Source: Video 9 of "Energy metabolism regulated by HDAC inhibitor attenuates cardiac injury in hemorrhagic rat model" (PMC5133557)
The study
The authors work with rats subjected to severe haemorrhage and with H9c2 cells, a rat heart myoblast line, under hypoxic injury (in the cell model, mimicked chemically with CoCl2). They test what the HDAC inhibitor valproic acid (VPA) does, and whether the protein MCL-1 is involved. Tim50, of the inner mitochondrial membrane, imports one form of MCL-1 into the mitochondrial matrix.

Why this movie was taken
It belongs to a series of live H9c2 films with MCL-1 overexpressed or silenced, Tim50 silenced, or controls, each with or without VPA. Here the cells received Tim50 siRNA and no VPA, and were subjected to hypoxic injury. Green (printed label W=523) shows mitochondria; the text available does not name the dye. Single panel, DeltaVision microscope. The printed clock runs from 0 to about 9 h over 55 frames, about 10 min apart. Scale bar 25 µm.

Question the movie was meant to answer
What happens over time to the mitochondria, their shape, distribution and signal, in hypoxic cells with Tim50 silenced and no VPA?

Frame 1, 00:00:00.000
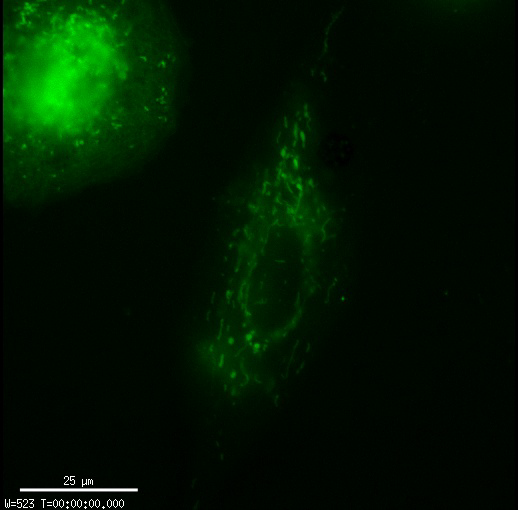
Two H9c2 myoblasts are maintaining separate mitochondrial populations, seen through a mitochondrial marker. Mitochondria normally fuse and divide continuously and travel along microtubules, while the inner membrane's proton gradient powers both ATP synthesis and protein import. Tim50 is the TIM23 receptor that hands presequence-bearing proteins, including a form of MCL-1, to the matrix; in other cells, matrix MCL-1 supports cristae, ATP production and fusion. Silencing Tim50 should therefore starve the matrix of MCL-1 and many other proteins, and the film asks how such mitochondria fare under hypoxic injury without VPA.

At clock zero, the spindle-shaped cell still has a spread-out population: short rods and a few curved threads line the dark nucleus, align with the cell's long axis and reach into its thin processes, so microtubule-based positioning is probably intact. Most are separate pieces, with some rounded dots, suggesting division already outweighs fusion, though silencing, hypoxia or this cell's baseline could each explain that. The neighbouring broad cell has dot-like mitochondria at its margin and an intense, hazy mass around its centre. That mass may be mitochondria crowded in a thick, out-of-focus region, while its cytoplasmic haze could mean dye released from depolarised mitochondria; one frame cannot decide.

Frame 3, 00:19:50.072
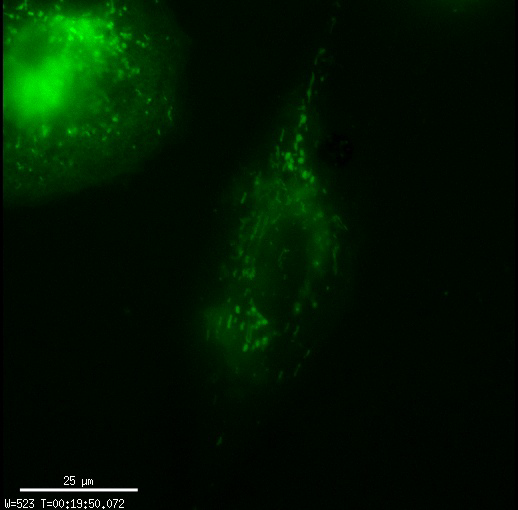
Both myoblasts are still moving their mitochondria, so transport has not failed in these first 20 minutes; because motors need ATP, some energy supply evidently remains. In the spindle-shaped cell, mitochondria now form a chain along the base of one process, where there was a gap, while those at the opposite end have drawn back toward the nucleus and gathered in a cluster. The cell body is moving too: a hazy bulge on its flank slides about 7 µm, and the lower nuclear edge a few micrometres, in the same direction as the retreating mitochondria. Cytoplasmic movement therefore probably carries part of that retreat, while microtubule motors more likely built the chain.

Most pieces in the cluster are short rods and dots, and the longer curved threads seen there earlier are no longer evident. Division may be gaining over fusion, but the nuclear rim has also blurred, so a focal change could hide threads.

In the broad cell, the central mass has shifted inward, exposing separate mitochondria around it and a dark, rounded area that may be part of the nucleus or a vacuole. The cell margin barely moved. This rearrangement favours crowding as part of the earlier haze, although cytoplasmic dye remains possible.

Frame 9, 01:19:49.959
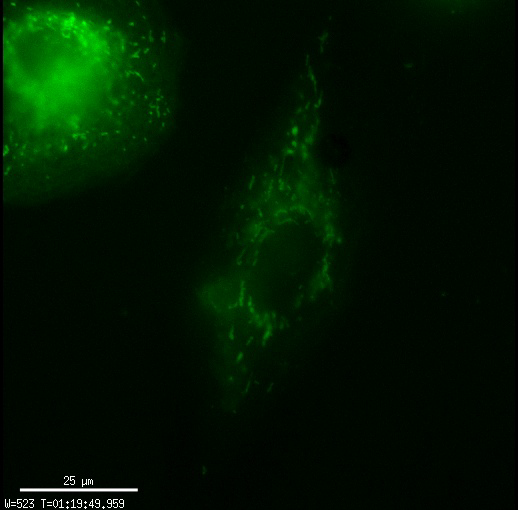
Both myoblasts keep redistributing their mitochondria without obvious collapse, so an hour more of hypoxic injury with Tim50 silenced has not yet stopped transport or visibly swollen the organelles. In the spindle-shaped cell, the cluster below the nucleus has loosened and rods now line the lower process again, mostly late in the interval. Motors running outward along microtubules, probably kinesins, would explain this, so the earlier retreat was reversible.

Short curved threads are again resolved around the sharper nuclear rim, which weakens my suggestion that division was gaining; focus probably hid them. Most mitochondria are still separate rods, so the balance of fusion and division shows no clear trend.

In the broad cell, mitochondria now ring the dark oval, which is therefore probably the nucleus. The intense mass beside it has gradually spread and dimmed. Dispersal of crowded mitochondria or cell flattening could do this, but bleaching or partial loss of membrane potential, if the dye depends on it, remain possible. Distinct peripheral mitochondria argue against wholesale depolarisation.

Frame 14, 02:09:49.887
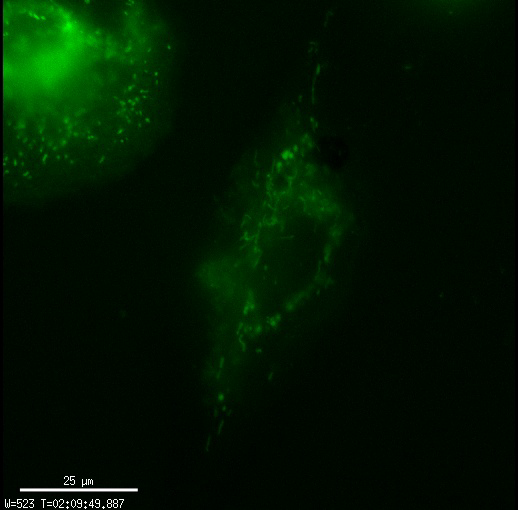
The two myoblasts are now diverging: the spindle-shaped cell is sending a file of mitochondria outward and retaining threads, while its broad neighbour's peripheral mitochondria are almost all dots and short rods. In the spindle-shaped cell, the file entering the lower process ends about 8 µm farther out, roughly half of that gained in the last 20 minutes. Kinesin-driven transport probably explains this better than growth of the process, because isolated rods already lay well beyond the file at several times in this interval. The flank bulge meanwhile slides about 6 µm the other way, toward the upper process, so organelles and cytoplasm are not simply moving together. Above and beside the nucleus, curved threads of several micrometres, some apparently branched, stand out more clearly. Some may have formed by fusion, although overlap or focus could mimic joining; either way, Tim50 silencing has not produced uniform fragmentation here.

In the broad cell, the hazy centre shifts away from the lower margin and small mitochondria become more numerous between them, while the margin stays nearly still. Outward transport and a thinner, less hazy cytoplasm could both explain this. The persistently short shapes suggest division outweighs fusion there, but no division event is resolved. Distinct labelled mitochondria still argue against general depolarisation, if the dye is potential-dependent.

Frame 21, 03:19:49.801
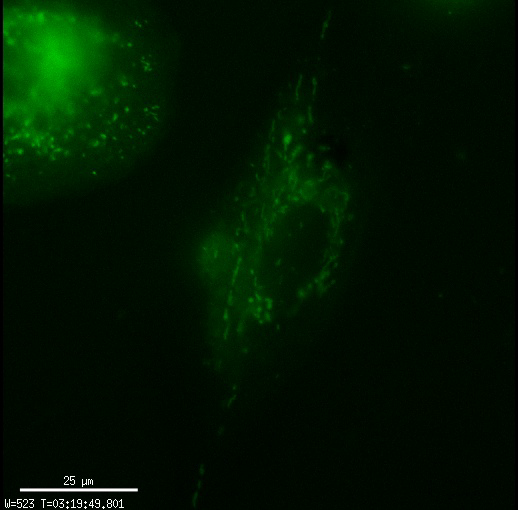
The spindle-shaped myoblast is extending its mitochondrial supply line: more than three hours into the film, its lower process carries mitochondria about 10 µm farther out, mostly within the first half hour. Kinesin transport probably explains this; single rods had visited that stretch before, so the process need not have grown. In the last 10 minutes, rods form a file beside the nucleus leading toward that process, while others line up in parallel at the base of the opposite process. They probably follow microtubule bundles, so tracks and enough ATP for motors evidently persist. The flank bulge creeps another 5 µm or so toward the upper process and now lets a couple of short mitochondria be resolved inside its haze, so it is probably a thick lobe of the cell. Threads above the nucleus were longer midway and now look shorter, but focus varies, so I would not infer division.

In the broad myoblast, many mitochondria near the lower margin end closer to the centre and more clustered, mostly in the last 10 minutes, although the margin holds still. The earlier outward spread was therefore not a lasting trend; dynein-driven retreat or cytoplasmic flow could explain its partial reversal. Its mitochondria remain short and distinctly labelled, with no obvious swelling or general loss of signal from individual organelles.

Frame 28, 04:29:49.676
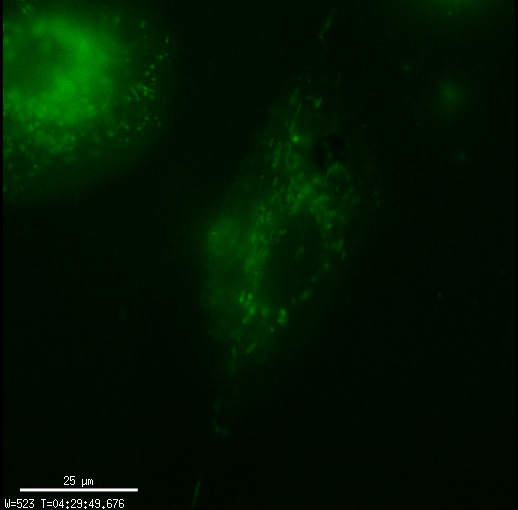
Both myoblasts are still shuttling mitochondria, but neither sustains its earlier outward push. In the spindle-shaped cell, the lower process now holds only a few faint pieces, and its contents advanced and retreated in between, so the supply line I described was temporary. The long file beside the nucleus has broken up; mitochondria gathered around the lower nuclear rim, mostly after four hours, and there they now look like short, stout rods and dots. Dynein-driven return could explain the gathering, and division or mild swelling the shapes, but threads were resolved along the rim 20 minutes earlier and focus has softened.

In the broad cell, mitochondria spread outward again within 10 minutes, including a curved thread of several micrometres, so its fragmentation is not absolute. The central haze then dimmed gradually and opened around the probable nucleus, which fits perinuclear crowding being redistributed, though bleaching or dye loss remains possible. The late blurring of its lower mitochondria is probably focus; those near the side facing its neighbour remain distinct, arguing against general depolarisation if the dye is potential-dependent.

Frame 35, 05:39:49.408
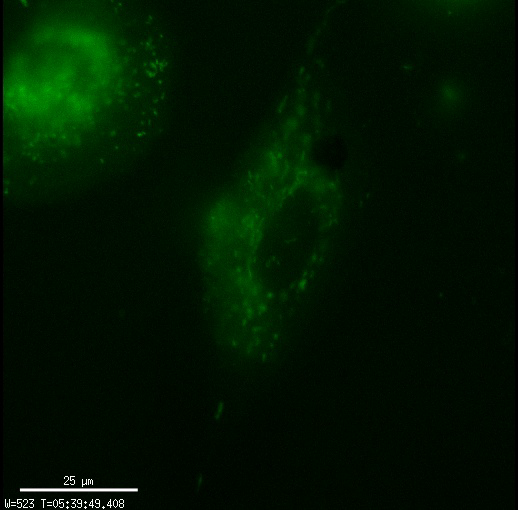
Both myoblasts still reposition mitochondria past five and a half hours, so motor transport has not stopped. In the spindle-shaped cell, threads realigned beside the nucleus within 10 minutes and formed parallel files toward the lower process by 20, then dispersed. The stout rods at the lower nuclear rim soon gave way to thinner forms, which weakens my mild-swelling suggestion. The lower cell body now holds mostly dots and short rods where those files ran. Division could explain this, but so could replacement by other mitochondria or threads tilting out of focus; threads persist along the nuclear rim. Separate rods still travel in the lower process, and a chain occupies the upper one. The nucleus and flank bulge each end about 3 µm nearer the upper process, so part of the redistribution may be the cell body moving.

In the broad cell, short mitochondria gather at the margin facing its neighbour, mostly in the last 20 minutes, while those near its lower margin thin out. Local microtubule transport probably redistributes them. The perinuclear signal becomes uneven, concentrated on the nucleus's lower side, which fits crowding better than uniform dye release. Distinct peripheral mitochondria still argue against general depolarisation, if the dye is potential-dependent.

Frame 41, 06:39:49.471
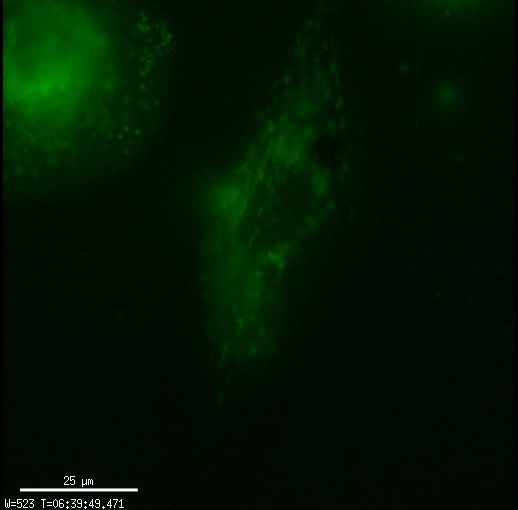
The spindle-shaped myoblast is moving its cell body toward the upper process, and its mitochondria go with it. The nucleus travels about 7 µm that way within the hour, its fastest sustained run so far, and the flank bulge about 5 µm. Within about 20 minutes the single chain in the upper process becomes several parallel files across a broader base, and these persist. The lower process loses its separate rods by about 40 minutes, before a new file enters its base in the last 20. Nuclear translocation and a widening upper end suggest a migrating cell switching its leading end, although no cell-edge label confirms this; microtubule motors are still needed for the late file running the opposite way. Mitochondria also gather at the lower nuclear rim late on, while aligned threads several micrometres long reappear beside and across the nucleus. Fragmentation is therefore still not progressive here.

In the broad cell, the dark oval disappears into central haze by half an hour, though the margin stays put. Central thickening or a focus shift could hide the nucleus; dye release remains possible. Its peripheral mitochondria regroup along the margin and look softer, but they remain about 1.3 µm long and 0.9 µm wide, much as in the previous hour. That gives no support for swelling or further division, within the limits of resolution. They remain distinctly labelled, arguing against general depolarisation if the dye is potential-dependent.

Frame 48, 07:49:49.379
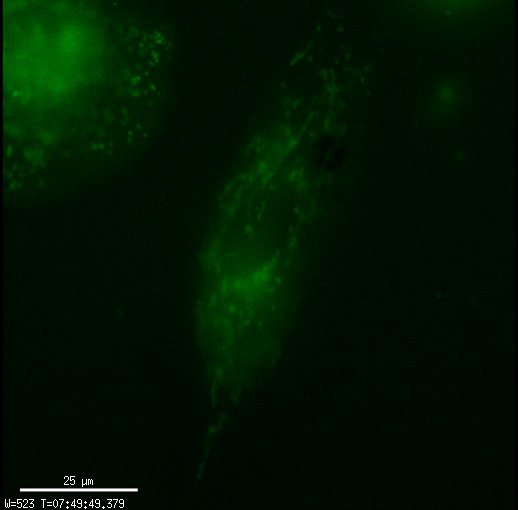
The spindle-shaped myoblast is resupplying its lower process nearly eight hours into the film. Mitochondria advance about 20 µm along it within 20 minutes, become a nearly continuous file, and largely hold there. Isolated rods lay equally far out earlier in the film, so kinesin transport along an existing process is the likelier cause, and motor ATP and tracks evidently persist.

The parallel files in the upper process meanwhile loosen into scattered rods and dots. A straight thread roughly 17 µm long finally links that base to the nuclear region; fusion or end-to-end alignment on microtubules could produce it. The nucleus sits about 4 µm nearer the lower process, reversing part of its previous run, while signal gathers at its lower rim, most strongly in the last 20 minutes. The centre of the cell's labelled mass moves about 7 µm the same way, so the cell body itself is probably shifting back.

In the broad cell, peripheral mitochondria near its neighbour resolve sharply again as short rods and dots within 10 minutes, so their earlier softness was probably focus. They cluster repeatedly at that margin, while those near the lower margin soften again by the end. Its central signal loses its bright lower band, fitting redistribution, though bleaching or dye loss remains possible.

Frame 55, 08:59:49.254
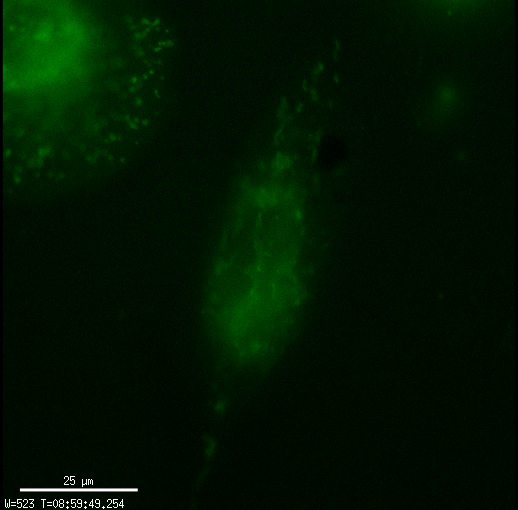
The spindle-shaped myoblast is drawing in its upper end, shifting its contents toward the lower process and becoming more compact. Mitochondria at the upper base narrow to one tapering file, whose far end lies about 6 µm farther in, mostly after 8 h 20 min. The nucleus moves another 2–3 µm downward by 8 h 20 min before its rim becomes hard to follow, and haze thickens below it. The brightly labelled area shrinks by about 15%, mostly after 8 h 30 min. Actomyosin-driven retraction with partial rounding could do this, although the unlabelled cell edge is not directly visible and focus could add haze.

The straight 17 µm thread disappeared within 10 minutes, favouring temporary alignment over a lasting fused mitochondrion. Parallel threads cross the nucleus around 8 h 10–30 min, blur, then partly return. The lower file thins to separate clumps, so resupply was not sustained.

In the broad cell, mitochondria remain short but distinct along the margin, while its central signal regains a brighter lower band. Over nine hours, neither cell shows steady fragmentation, but the broad cell has lost about half its total signal and the spindle-shaped cell under a tenth. Uniform bleaching would dim both alike, so dye loss, partial depolarisation, thinning or movement out of view may contribute in the broad cell; this film alone cannot say whether Tim50 loss matters.

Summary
Mitochondria join, divide and travel along microtubules, and their inner-membrane potential drives protein import through Tim50. Two H9c2 myoblasts kept repositioning them for nine hours of hypoxic injury, and neither visibly died.

The spindle-shaped cell began with mostly separate rods, some threads around its nucleus and mitochondria in both processes. It repeatedly filled and emptied these processes: the lower filled by about 3 h 20 min, thinned by 4 h 30 min, refilled before 7 h 50 min and then broke into clumps. Isolated rods lay far out in the lower process from the start, so these cycles reflect transport more than growth. The cell body moved too: the nucleus ran toward the upper process until 6 h 40 min, when parallel files filled a broad upper base, then turned back. By 9 h the upper end had tapered and the labelled body was about 15% more compact than at 7 h 50 min.

The broad cell kept mostly dots and short rods. Its bright central mass opened around the probable nucleus by 1 h 20 min and later dimmed. By 9 h a band of short mitochondria lined its nearly still margin.

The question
The movie answers partly. Distribution is clearest: mitochondria shift reversibly in the spindle-shaped cell (1:20, 4:30, 6:40, 9:00) and end as a peripheral band in the broad cell. Shape shows no steady fragmentation: the broad cell's peripheral mitochondria stay about 1.4 µm long, and threads still cross the other cell's nucleus at 9:00, though haze and focus limit this. Total signal falls by about 55% in the broad cell but under 10% in the spindle-shaped one, where resolved mitochondria dim by about a third while the haze does not. Bleaching alone should affect both alike; thinning, focus, dye loss or partial depolarisation could add to it. Tim50 depletion lowers membrane potential in human cells (PMC8346121), but the dye here is unnamed.

The series' non-targeting siRNA film, also without VPA, gives a comparison: its main cell likewise carries mostly dots and short rods from the start, its neighbour has longer threads, and its signal also falls. Short mitochondria here therefore cannot be credited to Tim50 silencing. With so few cells, neither Tim50's effect nor hypoxia's can be isolated.

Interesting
The spindle-shaped cell's nucleus moves roughly 15 µm toward the upper process by 6 h 40 min, about half of it in the last hour, then about 6 µm back by 8 h 20 min. The cell may be switching direction of migration, with mitochondria following. I am confident of the movement, less of its cause. Label nucleus and plasma membrane, then inhibit myosin II or microtubules.

A hazy bulge on that cell's flank travels about 30 µm toward the same end between 0:00 and 6:40, fastest in the first 20 minutes, then merges with the cell body. It could be a thick lobe; only a few mitochondria are resolved inside it. I am fairly sure it is one structure. Confocal stacks with an actin reporter would show what it is.

Two cells sharing one field differ in mitochondrial length and in how much signal they lose. Local division, anchoring, differing silencing or differing potential could explain this; confidence is low. Because the control film also mixes short and long forms, cell-to-cell variation must be measured first. Measure Tim50 cell by cell, image a matrix photoactivatable marker for fusion and a potential-sensitive dye, and inhibit Drp1, with control siRNA.

